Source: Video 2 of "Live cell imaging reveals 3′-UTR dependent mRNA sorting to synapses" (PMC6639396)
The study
The authors film single mRNA granules in dendrites of living cultured rat hippocampal neurons, using the MS2 system, to test what the 3'-UTR of Rgs4 mRNA, neuronal activity and the RNA-binding protein Staufen2 do in mRNA transport.

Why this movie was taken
It is part of the basic description of how reporter granules behave in dendrites. It shows a dendrite of a neuron 14 days in culture, with no drug treatment mentioned. The neuron carries a reporter mRNA (LacZ coding sequence, MS2 stem-loops, Rgs4 3'-UTR) and the MS2 coat protein fused to GFP (tdMCP-GFP), which binds the stem-loops. GFP is the only channel, apparently shown in inverted grey, so dark spots are GFP-labelled reporter granules. A nuclear localization signal on the coat protein is meant to draw unbound protein into the nucleus. Red arrowheads were added by the authors to point out granules. Single panel, spinning disk microscope, about 15.3 frames per second; the printed clock runs from 0 to about 30 s. Playback is 2x real time. Scale bar 10 µm.

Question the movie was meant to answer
Do reporter mRNA granules change position along the dendrite, and if so, how far and in which direction?

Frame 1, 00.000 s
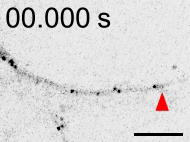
This dendrite is storing and shipping mRNA far from the nucleus, so that proteins can be made locally near synapses. In neurons generally, RNA-binding proteins such as Staufen2 package mRNAs into granules, often through 3'-UTR sequences. Kinesin and dynein then haul the granules along microtubules, which in dendrites have mixed polarity, so a granule can run either way, pause or stay anchored. Here tdMCP-GFP decorates the MS2 loops of a reporter carrying the Rgs4 3'-UTR, so each compact spot reports one or more reporter mRNAs. It shows neither the motors nor translation.

At time zero the reporter has already reached this stretch of dendrite. Several granules crowd the thicker end, then more than 10 µm holds only diffuse signal, and beyond it single granules and a close pair sit roughly 4 to 8 µm apart. The diffuse signal along the shaft is probably unbound coat protein that escaped nuclear retention, perhaps with dim granules among it. It fades as the process thins, so the thick end is probably nearer the soma, which is out of view. A second process nearby also holds granules. The authors' arrowhead marks weak signal just past the outermost strong granule. One frame cannot separate moving from anchored granules; the coming seconds test that.

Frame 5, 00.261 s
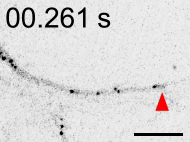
A granule in the second, nearby process is being carried, and it is the first clear mover. It slides past a neighbouring granule and ends about 1.1 µm from its start, moving away from the main dendrite. It advances steadily in one direction over about 0.26 s, averaging roughly 4 µm/s. Its two neighbours hold still, so drift of the whole cell cannot explain the shift. Such a fast, one-way step argues for active transport, probably by kinesin or dynein on a microtubule, although it exceeds the 1 to 2 µm/s often reported for mRNA granules and the run is short. Because the soma's direction along this process is unknown, the run cannot be called outward or inward, nor the motor named.

In the main dendrite, the strong granules stay within a few tenths of a micrometre, as expected if they are anchored or pausing. The weak signal at the arrowhead flickers without clear travel, so it may be a dim granule.

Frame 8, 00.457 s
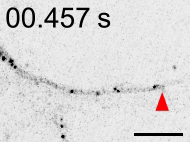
The granule in the second process is still being carried, now at the front of its short row and pulling away from its neighbours. It moves about 0.75 µm further in 0.20 s, and its gap to the nearest granule widens from about 1.4 to 2.1 µm while both neighbours stay put. It advances in the same direction at every step, at close to the earlier 4 µm/s; the last step looks shorter, but by too little to call slowing. Nearly 2 µm without a reversal makes free diffusion, which would step back and forth, a poor explanation, and strengthens the case for a processive motor, probably moving along one microtubule. The high speed remains unusual for mRNA granules.

The main dendrite's strong granules hold their positions, so transport here is selective: one granule travels while most stay anchored or paused. The weak signal at the arrowhead still flickers without net movement.

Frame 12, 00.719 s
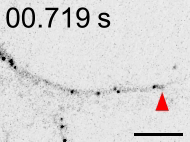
The granule in the second process keeps travelling the same way and has now reached the edge of the field. It covers about 0.9 µm in 0.26 s, and its gap to the nearest stationary granule widens from about 2.1 to 2.9 µm. Its path angles slightly, following the faint line of the process, as cargo on a microtubule track would. No step reverses, so the whole run is at least 2.7 µm in 0.72 s, still close to 4 µm/s on average. The last step looks short, but the granule is cut off by the field edge there, so this is not evidence of a pause. Its final run length and destination will probably stay unknown.

The main dendrite's strong granules stay put, probably tethered or between motor-driven runs; less than a second cannot tell these apart. One member of the close pair looks fainter, which is within flicker and does not show loss of mRNA. The weak signal at the arrowhead still makes no net progress.

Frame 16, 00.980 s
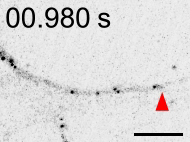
The travelling granule in the second process is leaving the field, and nothing shows that its motor has slowed. Its signal at the field edge falls by nearly half within the last 0.2 s and only the flank of the spot remains, as expected when a granule carried near 4 µm/s slides out of view. The gap to the nearest stationary granule appears to grow by only about 0.3 µm in 0.26 s because the visible part of the spot cannot move beyond the edge. A slight slowing, or a dimmer granule following behind, cannot be excluded, since another faint spot lies just behind it in this frame alone. The run is therefore a lower limit, and its destination is unknown.

The main dendrite's granules remain anchored or paused, shifting no more than about 0.2 µm without a consistent direction. The pair member that looked fainter is strong again, which confirms flicker rather than mRNA loss. The weak signal at the arrowhead still makes no net progress.

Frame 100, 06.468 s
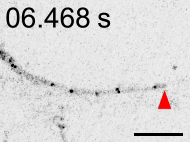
The main dendrite is now exporting a granule from its crowded thick end, probably outward from the soma, and the granule has already reversed twice. It leaves the outer edge of the cluster at about 3.7 s, runs some 3.4 µm outward by 4.4 s, turns back about 2 µm by 4.9 s, then turns again and travels nearly 7 µm outward at about 4.5 µm/s. Over the last 0.72 s it covers 3.5 µm, and its gap to the next stationary granule shrinks from about 7.7 to 4.1 µm. Long straight runs favour motors over diffusion. Abrupt reversals suggest that the cargo carries opposing motors or changes between microtubules of opposite polarity, but the movie shows neither. The speed is again high for mRNA cargo.

The granules farther along hold their places apart from small shifts, and the close pair jostles. The arrowheaded dim granule crept about 1 µm outward, then turned inward at about 6.1 s.

In the second process, a granule enters from the field edge at about 4.05 s and runs roughly 2.5 µm toward the main dendrite in 0.9 s. It then slows beside the parked granule and fades on a side path near 5.9 s. It may be the first traveller returning, but that one was out of view for 3 s.

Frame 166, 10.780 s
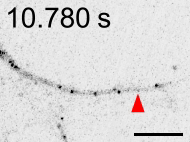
The dendrite is carrying mRNA back toward its crowded thick end, so transport along this one shaft runs both ways. From about 9.7 s a granule travels roughly 3.7 µm inward at about 3.5 µm/s without a visible reversal and finishes beside the granules clustered there, again favouring a motor over diffusion.

The outward traveller did stop: it can be followed without a gap until about 7.0 s, when it halts and stays, ending 2.6 µm short of the next stationary granule after small inward shifts. One granule thus alternates running and parking.

The authors' dim granule, faint but followable, has moved about 5.5 µm inward at roughly 2 µm/s, passing the outermost strong granule near 7.4 s, hesitating once and parking by about 9.6 s. The authors label this movement retrograde, so the thick end is the somal side. Mixed microtubule polarity would still leave dynein or kinesin possible. Passing a parked granule suggests that it does not block the way.

Strong granules farther along remain largely anchored. In the second process, a granule that had been parked moves about 1.4 µm away from the main dendrite and back between 8.0 and 9.4 s. One then leaves its stop at about 10.0 s and has moved nearly 2 µm away.

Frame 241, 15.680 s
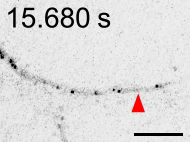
The dendrite is mostly storing its cargo now, and the outward traveller has become one of the parked granules. It stays about 2.6 to 3 µm inward of the next stationary granule, dimming abruptly at about 12.0 s and brightening again from about 15.5 s without leaving its place. Another granule, about 3 µm farther inward, had been faintly present there before; it brightens from about 12.2 s and dims again near 15.6 s. No spot crosses between the two, so changes in focus or in position across the shaft are the simplest reading. The nearly matching times would also fit an exchange too dim to follow. A spot that brightens here is therefore not necessarily newly arrived mRNA.

The strong granules farther out shift only a few tenths of a micrometre, and the close pair still jostles, so their anchoring lasts more than 15 s. The authors' dim granule stays paused throughout. Within the thick-end cluster, a granule probably runs about 2 µm toward the soma between 12.0 and 12.5 s. In the second process, the moving granule left the field at about 11.2 s.

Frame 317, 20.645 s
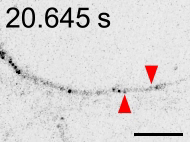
The dendrite has gone from mostly parked cargo to several runs at once. In its outer part two dim granules move inward, the direction the authors label retrograde. The first resumes at about 19.2 s and travels nearly 3 µm to just outside the close pair, about 1.9 µm of it in the last 0.98 s. The second comes in from beyond the outermost strong granule, passes it near 20.2 s, and covers about 2.5 µm in the same time. Steady speeds of 2 to 2.5 µm/s without reversals suggest motors, and passing a parked granule again suggests that it does not block the track.

Nearer the soma, cargo is going outward. A strong granule leaves the edge of the thick-end cluster at about 20.3 s and is already about 1 µm out, moving near 3 µm/s. The granule that had stopped in the middle stretch, parked for over 13 s, leaves at about 20.45 s and is running outward toward the next strong granule. Long parking is therefore reversible.

The strong granule between the close pair and the thick end fades to a trace but keeps its place, so it has not run away; defocus or mRNA loss could explain this. The outermost has also weakened. Uniform bleaching fits poorly because others remain strong.

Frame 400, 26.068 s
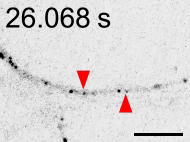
The main dendrite is sending many granules inward, and some travel most of the visible shaft. The second arrowheaded granule passes the close pair and reaches the faded granule's stop at about 23.6 s; one spot leaves that stop at 23.9 s, runs 3.3 µm and parks by 25.0 s, just outside a strong granule. The authors' label thus moves about 14 µm at roughly 3 µm/s. The stop is left empty, so the last leg may belong to the once-faded granule, alone or together with the arrival. The first dim granule stays parked. The pair's inner member leaves at about 24.4 s, pauses, and has run about 4.6 µm inward.

The granule that set off outward at 20.45 s vanishes at the next strong granule. A granule emerges inward from there at about 21.4 s and runs some 13 µm into the thick-end cluster and past its near edge by 23.9 s, near 5.5 µm/s. It may be the same one reversed.

Two granules run about 4 µm outward from near the cluster (20.3 to 21.6 s and 22.2 to 23.7 s) and then fade from view. The spot about 6 µm beyond the cluster is a long-standing resident that has brightened, not one of them newly parked.

From 25.7 s another granule enters from the distal dendrite, moving inward. In the second process, a granule joins from a side path at about 24.5 s and runs about 5 µm away from the main dendrite in 1.6 s.

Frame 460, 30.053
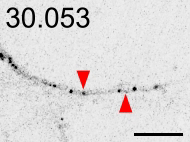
The main dendrite keeps returning mRNA toward the soma. The granule that entered from the distal end is followed without a gap for about 10 µm. It brightens, advances at about 2.8 µm/s, passes the parked distal granule near 28.2 s, slows to about 1 µm/s from 29.0 to 29.4 s, then speeds up again to about 2.5 µm/s. A motor escaping an obstacle or opposing motors could explain this hesitation.

The former inner member of the close pair reaches the stop of the second arrowheaded granule by about 26.5 s. Dim signals then shuttle between there and the next strong granule. At 27.6 s a granule leaves the inner side of that strong granule, runs about 3 µm inward in 0.75 s and stops where the earlier outward traveller had parked, later shifting about 0.5 µm farther in. The long-standing resident about 2 µm inward of it fades at the end. Granules arriving from opposite ends have now paused at nearly the same place.

Both arrowheaded granules remain parked. In the second process, a granule again arrives by the side path at about 28.1 s, pauses, and leaves the field near 29.7 s, while its neighbour stays put.

Over 30 s, then, reporter granules move both ways by micrometre-scale runs, some exceeding 10 µm, separated by pauses and long stops.

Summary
Neurons probably haul mRNA granules along dendritic microtubules and park them for local use. Here tdMCP-GFP follows Rgs4 3'-UTR reporter granules, not motors or translation. Most granules are parked at any moment while a few make fast, directed runs. Between 3.7 and 7.0 s a granule leaves the thick-end cluster, reverses twice and ends about 10 µm outward, where it parks for over 13 s. Another goes 3.7 µm inward between 9.7 and 10.8 s, so one shaft supports both directions. The first arrowheaded granule moves inward in two steps (about 6.1 to 9.6 s and 19.2 to 20.7 s), and the second follows from 19.6 to 25 s. Other long inward runs cover some 13 µm (21.4 to 23.9 s) and more than 10 µm (25.7 to 30.05 s). Outward runs of about 4 µm leave the cluster region at 20.3 and 22.2 s. Parking varies: the outer member of the close pair barely moves all movie, while its inner partner leaves at 24.4 s. Granules pass parked ones, and several fade or brighten in place. Long straight runs favour motors over diffusion, but no motor was identified.

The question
Yes, reporter granules change position, in both directions. The authors label the red-arrowheaded movements retrograde, so the thick end is the somal side. Net inward shifts are about 7.5 µm for the first arrowheaded granule and about 16 µm for the second, although the second's last 3 µm may belong to a granule it met. Outward displacement reaches about 10 µm. Displacements therefore range from almost none to well over 10 µm in 30 s, which fits the authors' choice of this movie to show different displacement lengths. Directional bias is answered only partly: this stretch carried more long inward runs, but it is one dendrite for 30 s, granules leave the field, and identities are uncertain where granules meet.

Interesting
First, several runs reach 3 to 5.5 µm/s. The average reported for β-actin mRNA in hippocampal dendrites is about 1.0 to 1.25 µm/s (PMC9804286, PMC5783941). Several motors could explain this, or carriage on an organelle, as shown for RNA granules on lysosomes in axons (PMC6890474). I am fairly sure of the speeds and unsure of the cause. Co-imaging lysosomes and inhibiting kinesin or dynein would test it.

Second, granules may share stops. The outward traveller parks about 3 µm inward of a strong stationary granule until 20.4 s, and an inward-moving granule halts at nearly the same place at 28.3 s. These could be docking sites near synapses. Confidence is low; mapping repeated stops against a synaptic marker and randomized positions would test it.

Third, direction may depend on position. The outward runs longer than about 2 µm all start in or near the thick-end cluster and are lost or stop within the inner half of the visible shaft, whereas inward runs occur along its whole length. Local microtubule polarity or motor regulation could differ along the dendrite. Confidence is low, because few runs were seen. EB3 comet imaging and longer recordings would test it. The second process, which may fork, also carries cargo both ways: four runs leave the field and one enters, at about 4 s.

